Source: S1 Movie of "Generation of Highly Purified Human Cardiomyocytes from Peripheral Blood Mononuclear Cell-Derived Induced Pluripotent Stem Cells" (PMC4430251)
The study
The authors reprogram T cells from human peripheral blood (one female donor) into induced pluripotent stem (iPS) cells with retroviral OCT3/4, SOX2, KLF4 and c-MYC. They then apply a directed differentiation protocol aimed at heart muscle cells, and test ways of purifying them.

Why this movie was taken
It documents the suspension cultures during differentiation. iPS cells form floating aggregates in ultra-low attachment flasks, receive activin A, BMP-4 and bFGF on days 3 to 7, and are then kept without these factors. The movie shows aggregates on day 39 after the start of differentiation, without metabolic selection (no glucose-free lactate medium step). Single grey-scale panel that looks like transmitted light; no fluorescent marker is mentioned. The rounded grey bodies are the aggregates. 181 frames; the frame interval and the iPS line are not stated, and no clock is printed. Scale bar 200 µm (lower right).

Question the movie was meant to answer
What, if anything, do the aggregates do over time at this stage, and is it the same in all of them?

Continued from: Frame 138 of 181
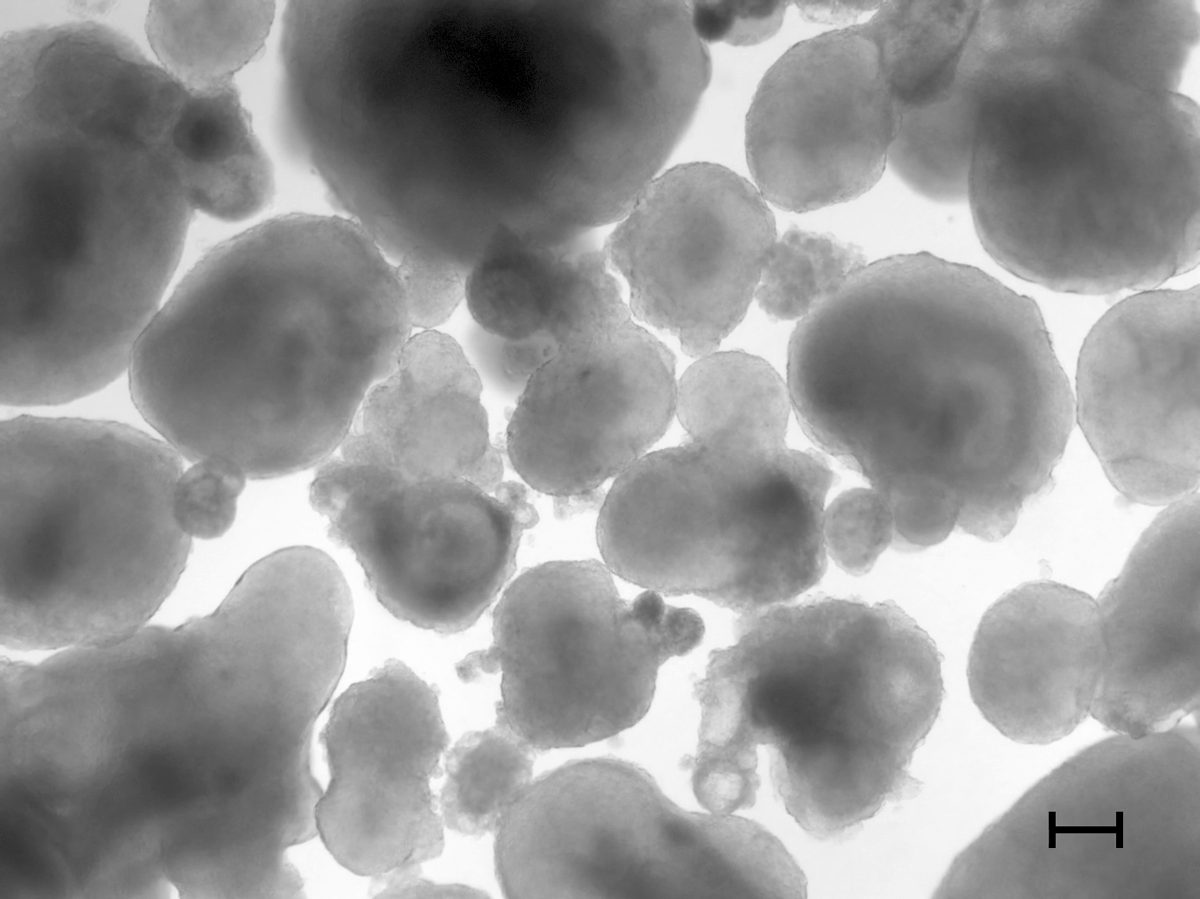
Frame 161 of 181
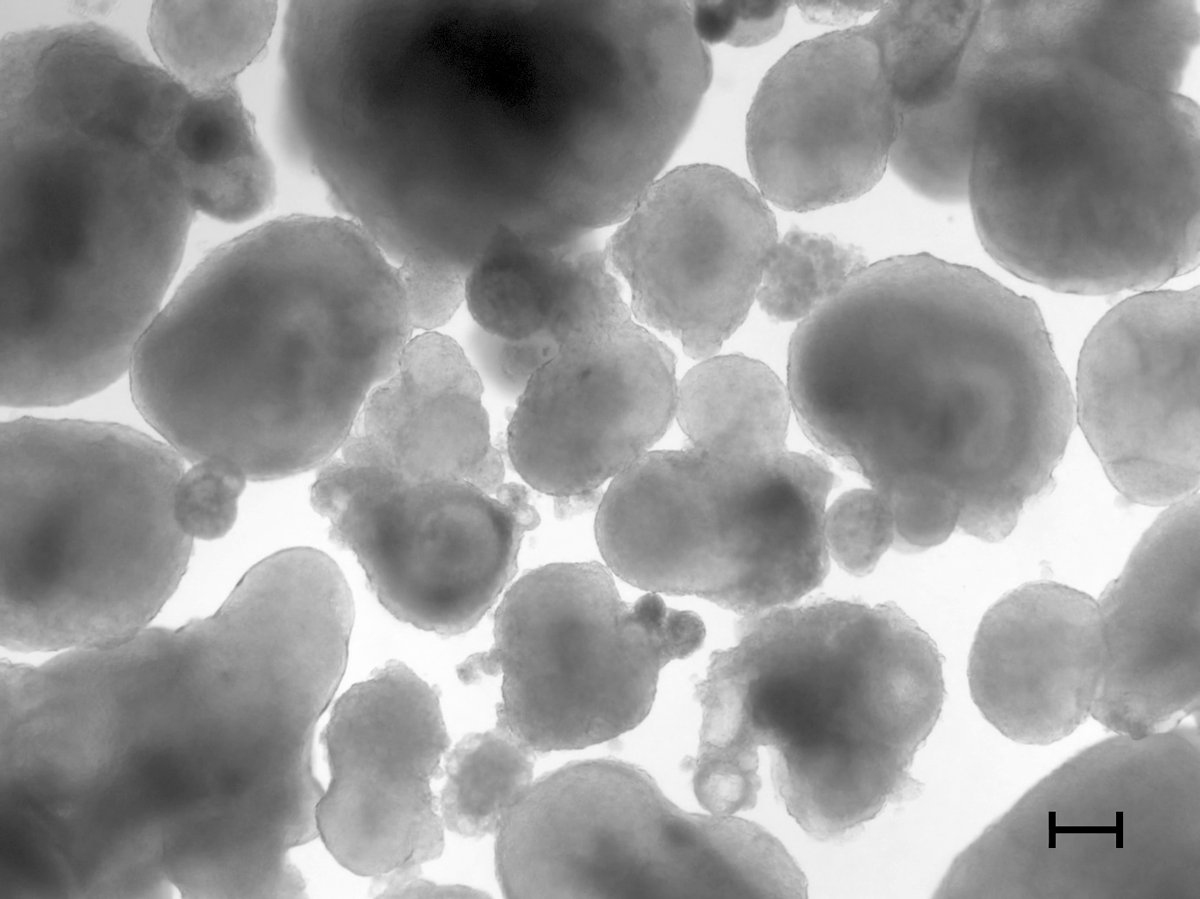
The central fused aggregate relaxes by frame 142 and then stays at rest through 161. Its oval lobe's free end moves back outward and its upper shoulder drops, softening the notch. Nineteen frames pass after its release without a beat, when its early rhythm left only about 17, so its pacemaker is clearly slowing while the twitch itself stays brief. Cardiomyocytes in the oval lobe presumably clear calcium as fast as before, but take longer to reach threshold again.

The other beating aggregates take their turns meanwhile. The round one beside the largest dense body contracts at 143 to 147, the bud on the large aggregate with the curved inner band at 146 to 148, the smooth oval neighbour at 149 to 152, and the budded aggregate at 152 to 157. The pale edge aggregate and its dark-spotted bud contract together again at 151 to 155, so this pair has never been seen to beat separately.

The largest dense aggregate's blurred flank bulges and recovers again at about 145 to 148, as it did near frame 59. This makes a slow contraction within it more plausible, though a hidden neighbour could still push it. The small two-lobed aggregate and the oval one in the upper cluster rest here. The other large bodies do not deform.

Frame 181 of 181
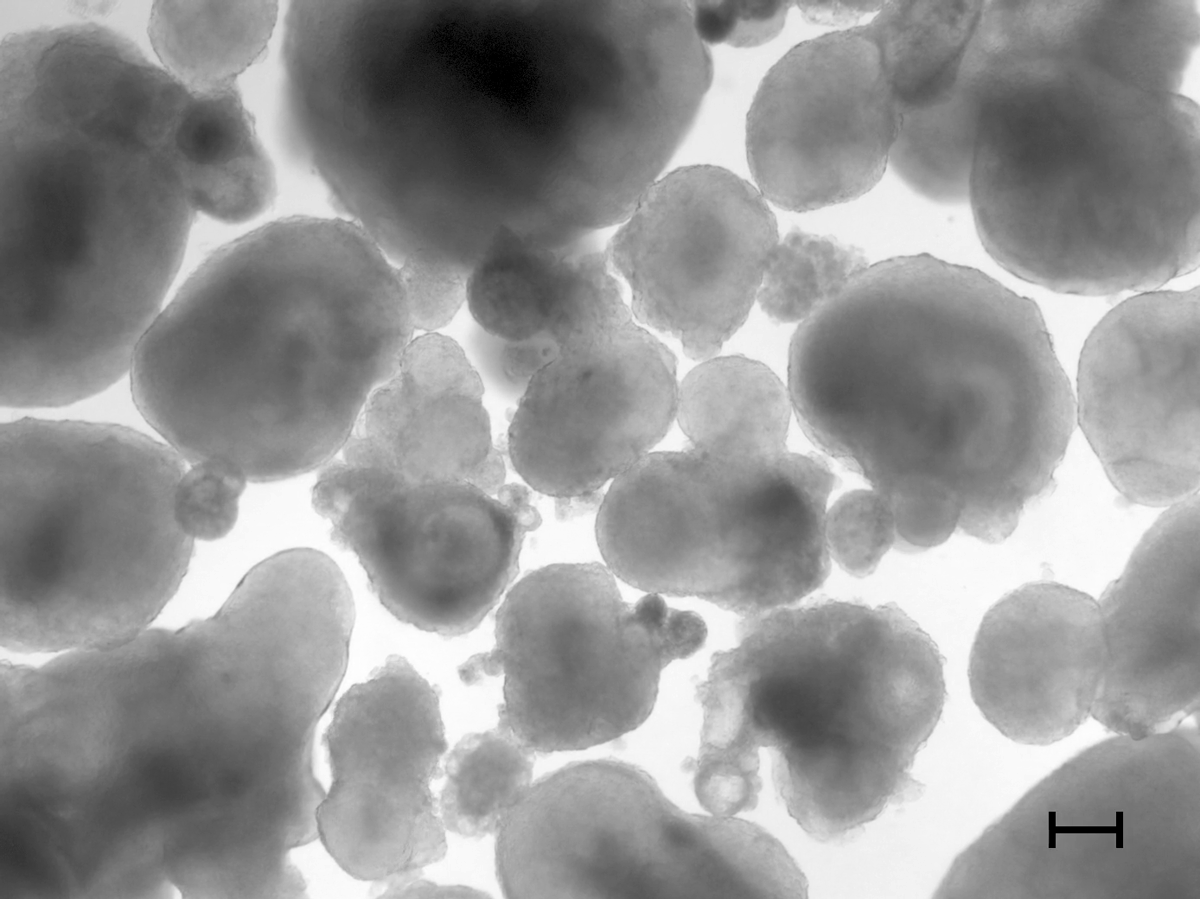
The small two-lobed aggregate is contracting as the movie ends. From frame 180 its whole body lengthens by about 20 µm and narrows, the same change it made twice before, so muscle pulling across its width explains this better than rolling. About 60 to 65 frames separate its contractions, although the movie ends before this one relaxes.

Earlier in this interval the pale lobed aggregate contracts at 163 to 167, and the central fused one at 165 to 167, 28 frames after its previous beat; its first intervals were 21. The bud on the large aggregate with the curved inner band contracts at about 177 to 180, keeping its steady interval of 31 to 32 frames. The slowing is therefore unequal between aggregates, so local pacemaker properties matter even if a shared change such as cooling contributes. Between about 168 and 176 nearly all of them rest.

The ring-like and most large dense bodies never visibly deform. Contraction is therefore patchy and uncoordinated between aggregates but fairly regular within each, as expected of an unpurified culture in which muscle content and pacing differ. The movie shows movement, not cell identity: quiet aggregates may still hold cardiomyocytes, and confirming them would need markers such as troponin.

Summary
By day 39, many of these aggregates behave like small independent heart tissues: at least ten separate sites twitch repeatedly, each at its own pace. In other iPS cultures, cardiomyocytes depolarise spontaneously, calcium makes their sarcomeres shorten, and gap junctions spread the beat. That mechanism fits here but was not imaged. The frame interval is unknown, so times are frames.

The central fused aggregate beats most clearly, at about frames 2, 23, 44, 66, 88, 112, 138 and 166. Each twitch draws its oval lobe in by about 10 µm and is over within about four frames, while the interval grows from 21 to 28 frames. The small two-lobed aggregate is slower: it becomes nearly 20 µm longer and narrower at the start, at 56 to 61, at 115 to 121 and at the end, and is short and broad at rest. The oval aggregate in the upper cluster contracts at 1, 38, 83 and 134. Slow shared drift of tens of micrometres or less underlies all this.

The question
The aggregates beat, but not all of them and not together. Intervals range from about 20 to over 60 frames, and even touching bodies keep different rhythms; the central aggregate and its smooth oval neighbour (about 6, 33, 61, 88, 120 and 151) overlap only by chance. One edge aggregate and the bud it touches always contract together. The ring-like aggregate and most large dense bodies only drift or are nudged. In human embryonic-stem-cell bodies, too, only some contract, 61 to 88% depending on activin A dose (PMC5253508). Without the frame interval, beats per minute cannot be given. Slow rhythms may be missed in so short a movie. Movement does not prove cardiac identity, nor does stillness exclude it.

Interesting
First, several rhythms slow during the movie: the central aggregate by about a third, the oval upper one from 45 to 51 frames, the budded one from about 30 to 36, but the bud on the large aggregate hardly at all. Cooling away from the incubator could do this, since beating of human iPS-derived cardiomyocytes rises with temperature (PMC10098744). I am confident of the slowing, not the cause. Filming at controlled temperatures would test it.

Second, in the central aggregate the oval lobe deforms strongly (about 9%) while the pale lobe moves almost as far with little change of shape (about 2%). Muscle may occupy one lobe and drag non-muscle tissue. I am fairly sure of the local movement, less of its source. Calcium mapping, and troponin and connexin-43 staining of sections, could show which lobes are muscle and coupled.

Third, clear beating appears in small to medium bodies and buds. Most large ones are still, although the flank of the largest shifts about 10 µm near frames 59 and 147. Thick or poorly oxygenated tissue may hide, dilute or lose muscle. Confidence is low. Size-sorted aggregates could be compared for troponin-positive fraction, hypoxia and cell death, and beating before and after dissociation.

